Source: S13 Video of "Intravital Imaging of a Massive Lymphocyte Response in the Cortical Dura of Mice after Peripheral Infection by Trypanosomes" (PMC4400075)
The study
The authors infect reporter mice with Trypanosoma brucei brucei, the parasite used to model sleeping sickness, by injection into the abdomen. They then use a two-photon microscope to film immune cells and parasites in the meninges and superficial brain of living, anaesthetised mice, through skull that has been thinned but not opened.

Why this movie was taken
It is part of the description of how two immune cell types behave near each other in infected mice. The mouse is a cross, hCD2-DsRed x CD11c-EYFP, 25 days after infection. T cells express DsRed (red); CD11c+ cells, mainly dendritic cells with possibly a few macrophages, express EYFP (yellow). Excitation was at 987 nm. It is a single panel, a 3D reconstruction seen in perspective above a white grid with 14.2 µm spacing. The printed clock (h:min:s) runs from 0 to about 19 min 41 s over 60 frames, so about 20 s per frame. Trypanosomes are not given a colour here.

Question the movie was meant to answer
How do T cells move in relation to dendritic cells, do the two touch, and if so for how long?

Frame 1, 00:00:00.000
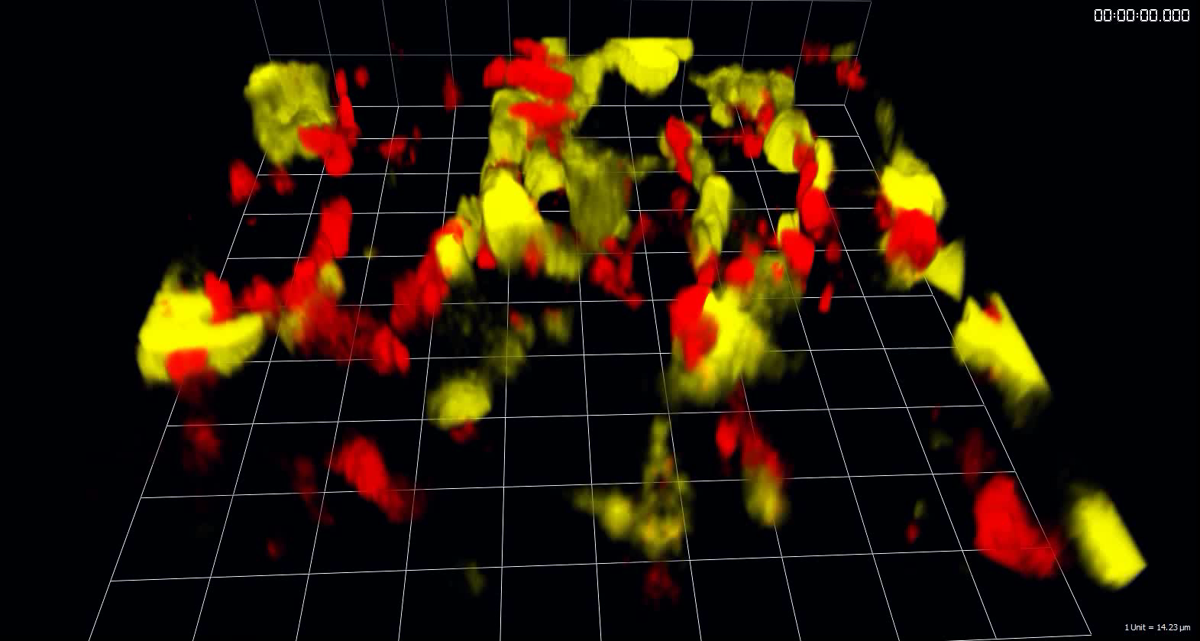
The infected meninges hold a dense mix of T cells (DsRed) and CD11c+ cells (EYFP), probably in the membranes just under the thinned skull. In healthy meninges both types are known to be sparse sentinels, so this crowding at day 25 fits inflammatory recruitment, although the movie has no uninfected comparison. Dendritic cells take up antigen, here potentially from trypanosomes, and display its peptides on MHC molecules. T cells crawl by actin-driven amoeboid movement and test those peptides with their receptors. In lymph nodes, brief touches usually mean scanning, while recognition can slow or arrest a T cell for many minutes to hours. The movie asks which behaviour occurs in this tissue.

At the start, the CD11c+ cells form bulky single bodies and packed clusters, many spanning about one grid unit or more, and one near the front extends a process. The T cells are mostly smaller, and several are elongated, as migrating T cells often are. Many lie against CD11c+ cells, including the large central one and those at both sides, while others stand apart. These are candidate contacts only: overlap in the perspective view can mimic touching, and one frame reveals neither movement nor contact duration.

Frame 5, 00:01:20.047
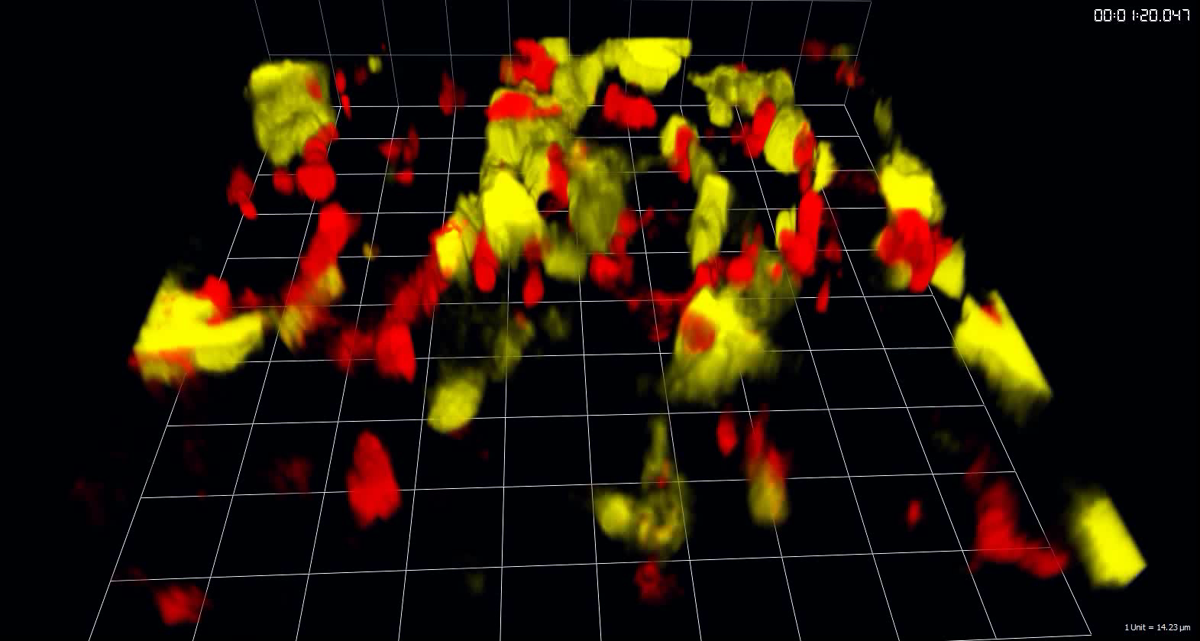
The T cells are patrolling actively while most CD11c+ cells hold their positions, so the T cells are the mobile partner and the CD11c+ cells a nearly fixed landscape. In the rear cluster, one T cell slides off the CD11c+ bodies and stands apart by 1:20, covering very roughly 10 µm in the last 40 s, a pace typical of amoeboid crawling. Another lengthens into the narrow gap between two CD11c+ cells, and two more emerge beneath the cluster, probably using its surfaces as a route.

Other T cells linger. One stays against the large central CD11c+ cell, its visible part shrinking to a rounded patch, and another remains beside the CD11c+ cell at the edge while changing shape. Brief and longer associations therefore seem to coexist, but 80 s cannot separate slow scanning from antigen-driven arrest, and confinement or adhesion could also hold a cell. The front CD11c+ cell draws in a side process without relocating, so its body is anchored but its membrane is active.

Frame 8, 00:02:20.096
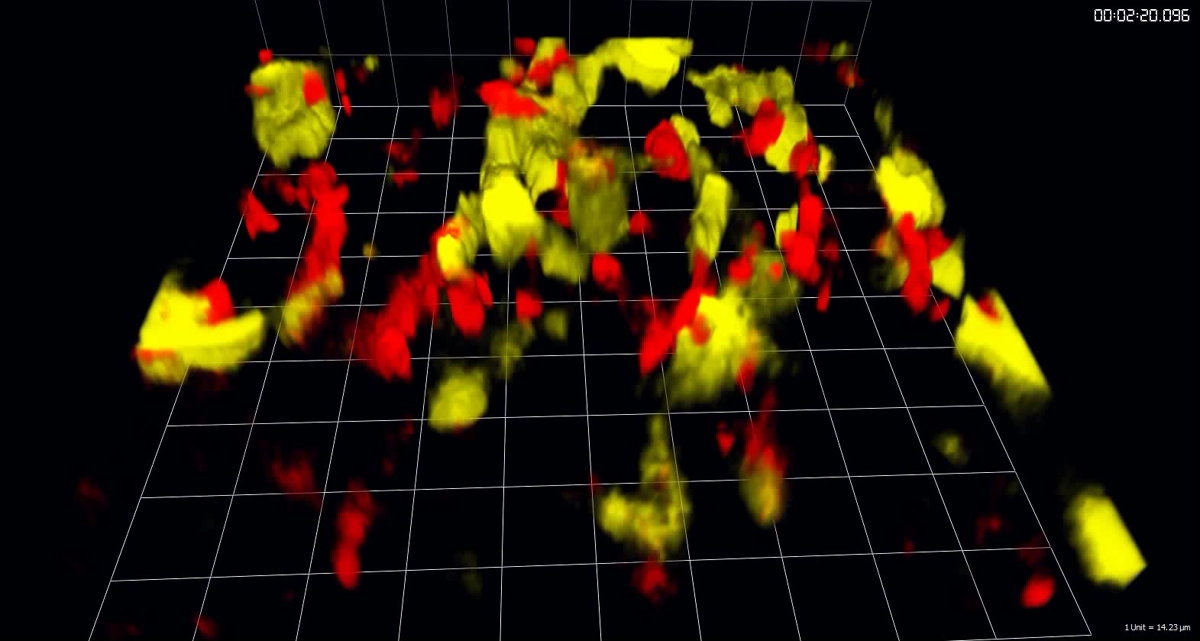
T cells now join new CD11c+ cells as well as leave old ones, so partner exchange runs in both directions. The T cell standing apart from the rear cluster closes the gap to a neighbouring CD11c+ cell by 1:40, then rounds up and is still beside it at 2:20. That slowing could be early receptor engagement or simply a pause while scanning. At the large central CD11c+ cell, a second T cell stretches along the flank while a small patch of the first persists, so one antigen-presenting cell may be serving several T cells at once.

Crawling does not depend on visible CD11c+ neighbours. A T cell in open tissue at the front pushes out a leading lobe, narrows and advances roughly 10 µm in a minute, probably along matrix or unlabelled cells. Meanwhile, a T cell stays on the left-edge CD11c+ cell throughout, a candidate longer contact. The CD11c+ bodies remain essentially fixed, so turnover of partners comes mainly from T cell motility.

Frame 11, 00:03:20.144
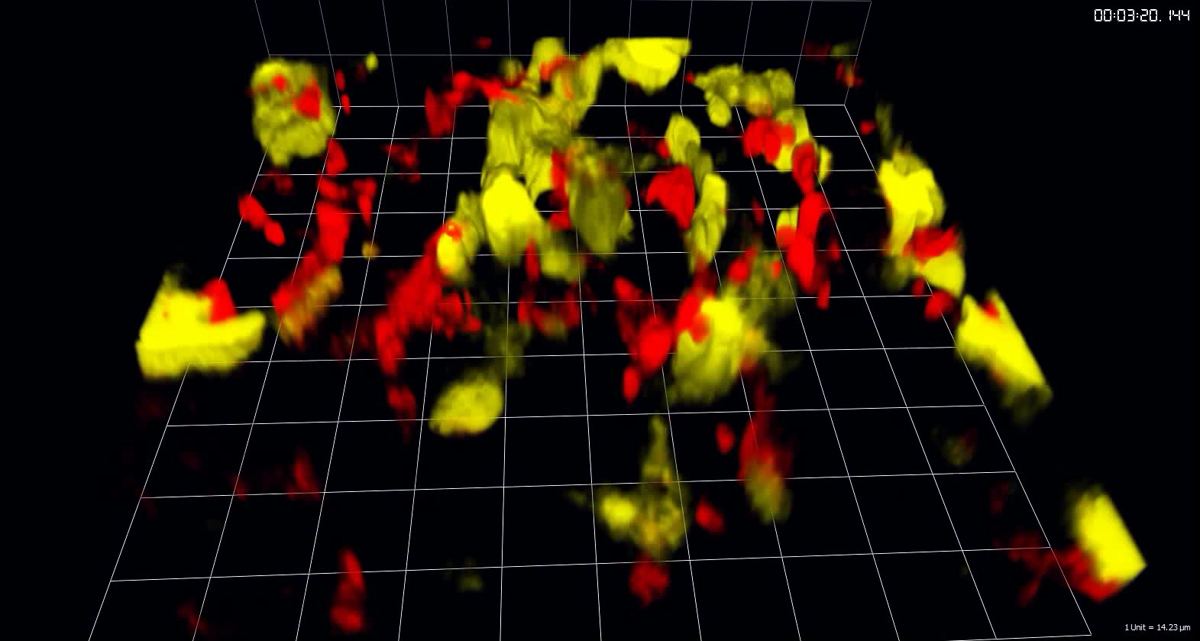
T cells are searching through crawling and partner exchange while a few stay with one CD11c+ cell. The clearest new encounter is in the front corner: a T cell standing apart at 2:20 stretches toward the CD11c+ cell, reaches its base by 3:00 and spreads beneath it at 3:20, with a fainter tail trailing. That sequence resembles a leading edge arriving first and the rear following, but directed attraction versus chance collision cannot be told from one cell.

In the rear, a T cell beside one CD11c+ cell slides to the gap next to an elongated neighbour, so its earlier pause was probably scanning. Another thins into a long strand as it extends off the cluster. At the large central CD11c+ cell, the stretched T cell becomes a compact body with a separate fragment or neighbour, yet remains close.

The left-edge T cell has now kept its place for over three minutes, still compatible with slow scanning or stable recognition.

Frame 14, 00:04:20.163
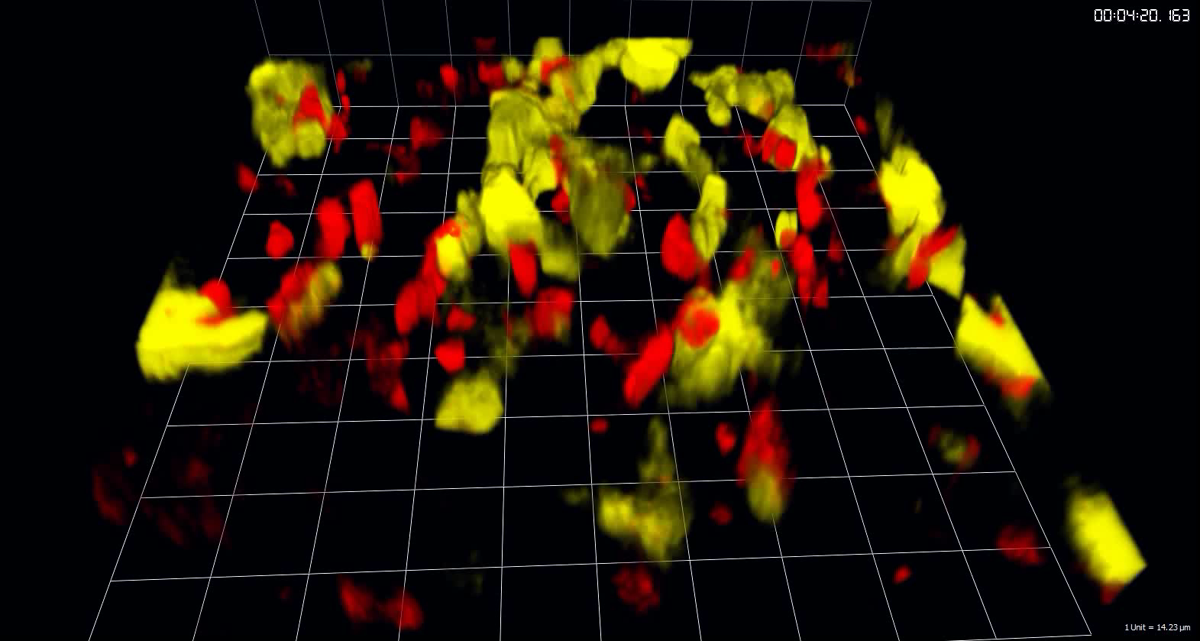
T cells are ending some encounters within a minute or two while maintaining others, which favours serial scanning as the common behaviour here. The front-corner meeting largely breaks up: the T cell material spread beneath that CD11c+ cell thins by 4:00, and by 4:20 only a small patch remains at its base, with a compact T cell standing apart nearby. Either the T cell moved off, or the earlier "tail" was a second cell that never engaged.

Beside the elongated CD11c+ cell in the rear, a T cell narrows and slides along its flank by 4:00, then stays near its lower end, so a T cell can move without leaving its apparent partner. Another emerges from beneath the bright rear cluster and lengthens, but remains against it. The crowded T cell stream next to that cluster resolves into separate bodies, one rounding up near a neighbouring CD11c+ cell.

At the large central CD11c+ cell, one T cell rounds on its face while another stretches alongside. The left-edge association now exceeds four minutes, but recognition remains unproven.

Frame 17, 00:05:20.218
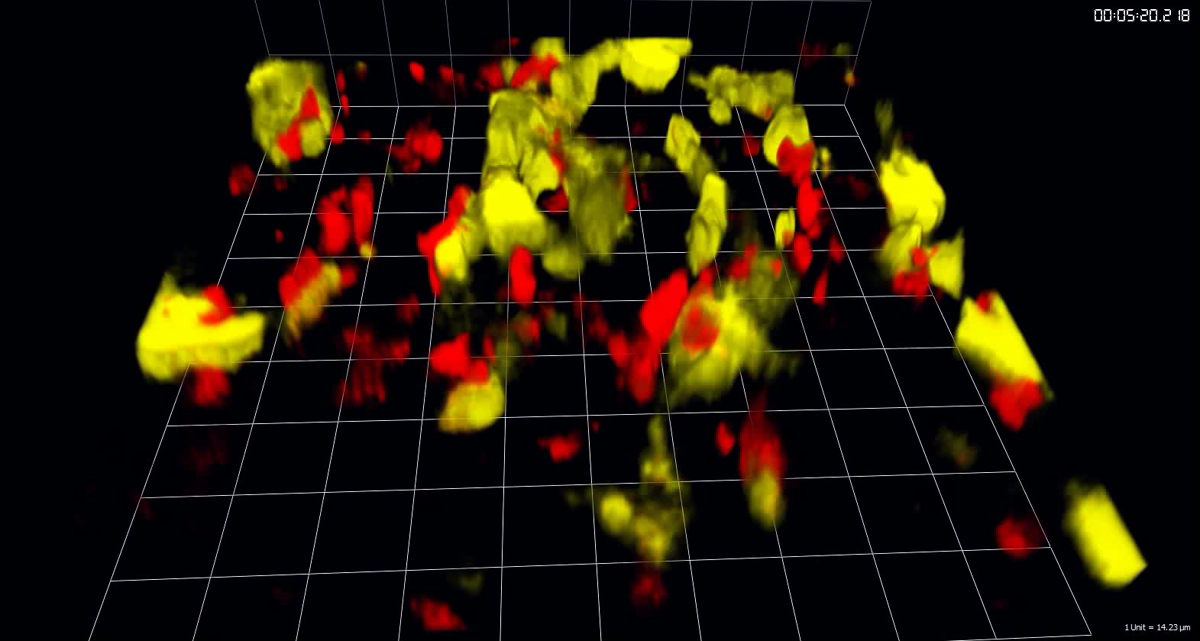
T cells are passing from one CD11c+ cell to another, which strengthens the case for serial scanning. The T cell beside the elongated CD11c+ cell in the rear, which had seemed to stay with its partner, leaves it and crawls to the flank of the large central CD11c+ cell by 5:20. It covers roughly one grid unit in a minute, a normal amoeboid pace. The central CD11c+ cell now has this newcomer, the T cell on its face and another lower on its flank apparently gathered around it.

A new encounter forms in front of the rear cluster. A T cell standing apart at 4:20 sends a lobe toward a compact CD11c+ cell, reaches it by 5:00 and remains against it, probably testing its surface. The CD11c+ body hardly moves.

The left-edge T cell has held its place for over five minutes while a second emerges beneath the same CD11c+ cell. Such sharing could reflect shared antigen, chemokines or simply crowding.

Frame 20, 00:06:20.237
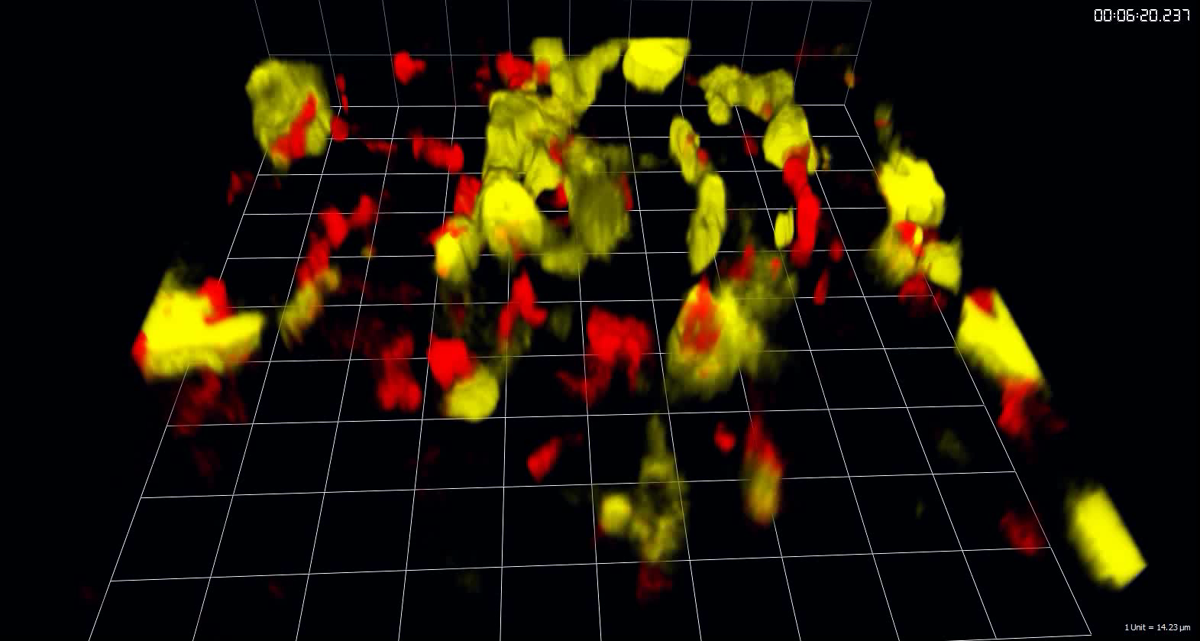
T cells are dispersing from the large central CD11c+ cell, so its gathering was mostly transient. The T cell material along its flank broadens, pulls clear by 6:00 and is separated by a visible gap at 6:20, with a lobe extending away. This mass probably includes both the newcomer and the T cell lower on the flank. Release within about a minute fits scanning without a stop signal, but the T cell on the face of the same CD11c+ cell remains, so local crowding alone does not hold or expel them all.

In front of the bright rear cluster, a T cell stretches, moves off and splits its front or rear into two lobes by 6:20. Forking like this may mean competing actin-driven protrusions testing different paths, though two overlapping cells are possible.

The T cell at the nearby compact CD11c+ cell stays beside it, now for at least 80 s. The left-edge association exceeds six minutes. Short and long pairings thus coexist among almost stationary CD11c+ cells.

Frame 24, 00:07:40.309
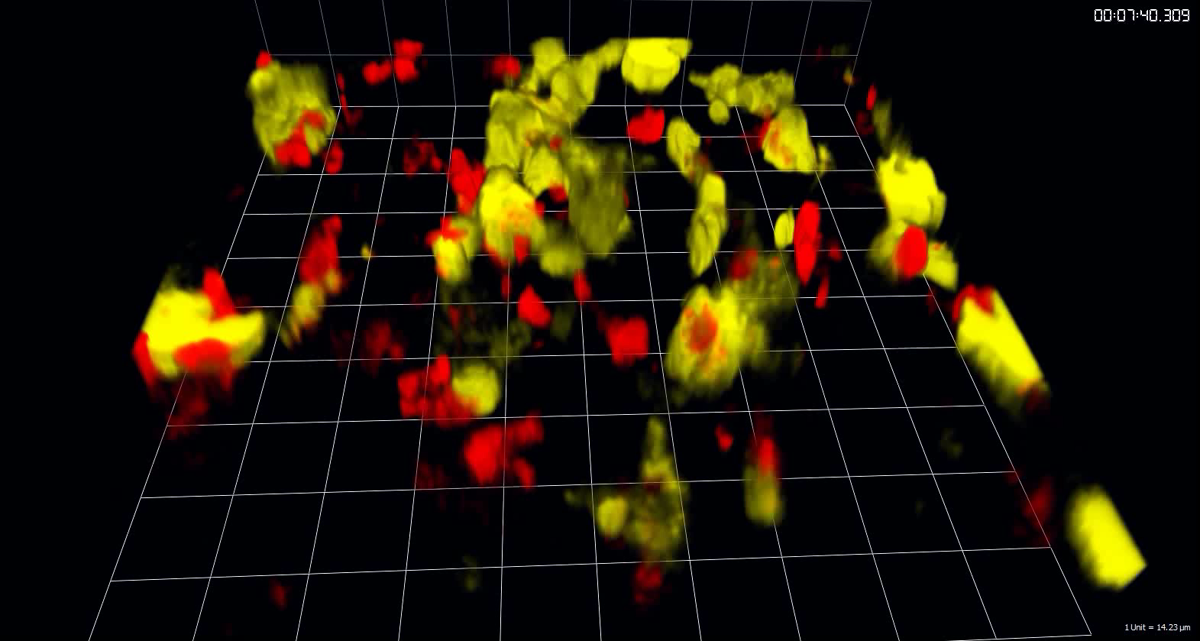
T cells keep changing partners, and several sort into separate cells as they do. The mass that pulled away from the large central CD11c+ cell divides: one part travels steadily forward through open tissue from 6:40 and nears another T cell, while the rest rounds up short of its former partner. This supports the earlier suspicion of at least two cells. The forked T cell near the bright cluster is compact by 6:40, consistent with one protrusion winning and the other retracting.

At the compact CD11c+ cell, a second T cell closes in by 7:00 and spreads against it as the first shrinks from view, so this partner is being shared or handed over. At the right-rear CD11c+ cell, a T cell emerges from a cleft in the CD11c+ signal and by 7:00–7:20 sits rounded against it, a new candidate contact.

The T cell signal on the central CD11c+ cell's face has been there since the movie began, and the T cell wedged at the rear of the left-edge cell has stayed over seven minutes. Another climbs from beneath that cell from about 6:40, probably the one already seen there, and spreads over its front face by 7:40. With CD11c+ bodies nearly fixed, the persistent pairings remain the best candidates for stable engagement, though antigen recognition is unproven.

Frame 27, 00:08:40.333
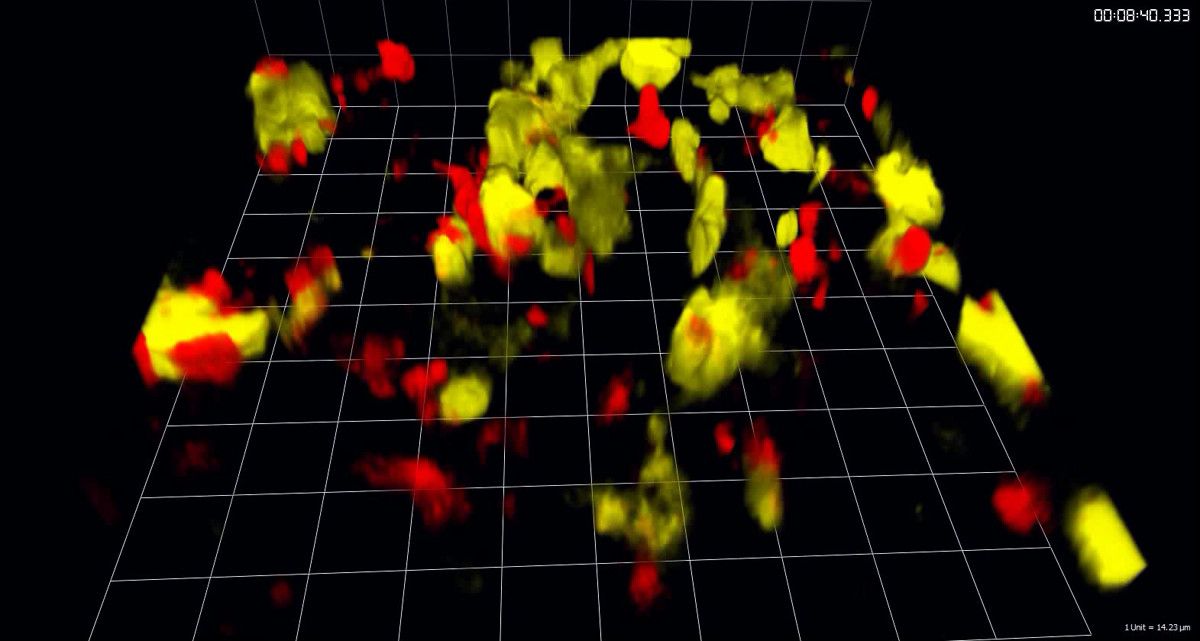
T cells are still recruited to and released from nearly stationary CD11c+ cells. At the base of the bright cluster, one T cell moves up onto a CD11c+ body. The T cell that had rounded up short of the large central CD11c+ cell elongates by 8:20 as a second T cell body appears just in front of it. At 8:40 a thin T cell lies at the cluster's lower edge; if it is the same cell it moved at about 36 µm/min, fast for a T cell, so a shared route with the first is only a guess. On the cluster's other flank, a T cell stretches along a CD11c+ body, enlarging its apparent contact as it moves.

A rear T cell that stood apart sends a narrow lobe to a CD11c+ cell and meets it at 8:40. Meanwhile T cell material streams off the compact CD11c+ cell's base, but two patches stay beside it. The neighbouring forward-moving T cell crosses roughly another grid unit and elongates sideways.

The T cell on the central CD11c+ cell's face leaves a much smaller visible patch after more than eight minutes, perhaps loosening or sinking out of view. At the left edge, the wedged T cell also passes eight minutes while the sheet on the front face broadens. The rounded T cell at the right-rear CD11c+ cell has not moved.

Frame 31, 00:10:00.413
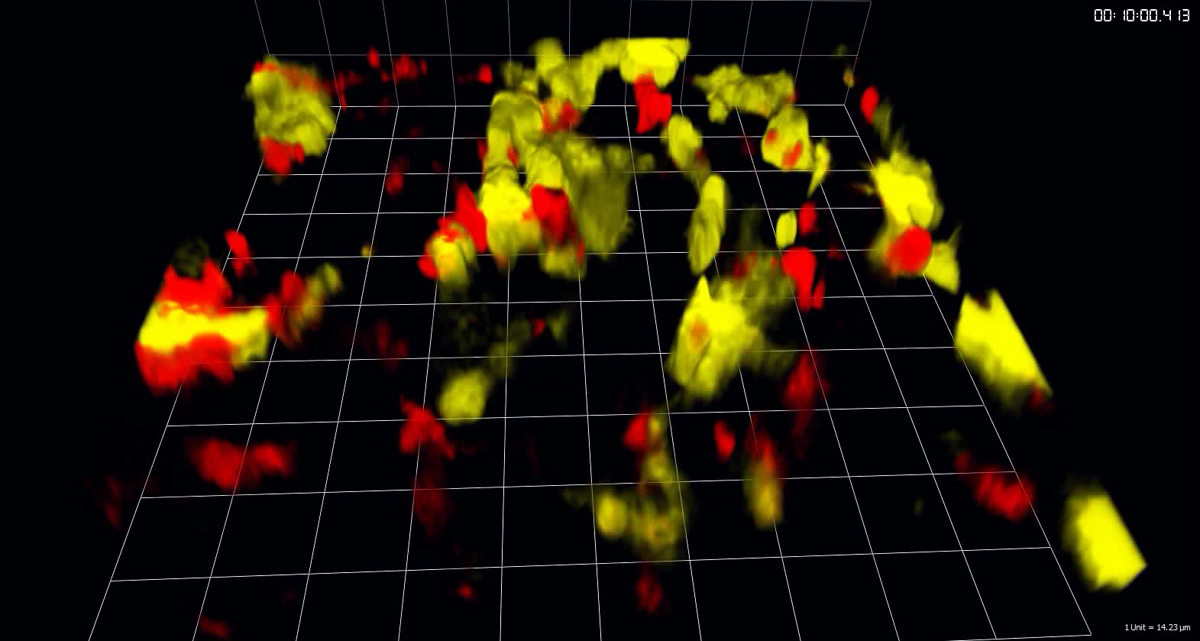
T cells are making a very brief visit at one CD11c+ cell while gathering at others, so the length of an encounter differs from partner to partner. At the compact CD11c+ cell, the earlier T cells have cleared its side by 9:00. One beside it, new or returning, meets its base by 9:20, stretches past and is compact just beyond it at 10:00, an apparent touch of under a minute that fits scanning without a stop signal. The forward-moving T cell now heads sideways through open tissue at roughly 21 µm/min, brisk amoeboid crawling.

At the left-edge CD11c+ cell, a new T cell sheet spreads broadly along the rear from 9:00 beside the T cell wedged there since the start, while the front face stays covered. Newcomers are therefore joining a long-staying neighbour; shared antigen, local chemokine or crowding could explain that.

In the bright cluster, a T cell fills the gap between CD11c+ bodies by 9:20 and stays, and another arrives at 9:20 against the small CD11c+ body at the cluster's edge, which already carried T cell signal on its top. The rounded T cell at the right-rear CD11c+ cell passes three minutes. The patch on the central CD11c+ cell's face shrinks to its smallest but persists, so that T cell may be partly hidden and need not have left.

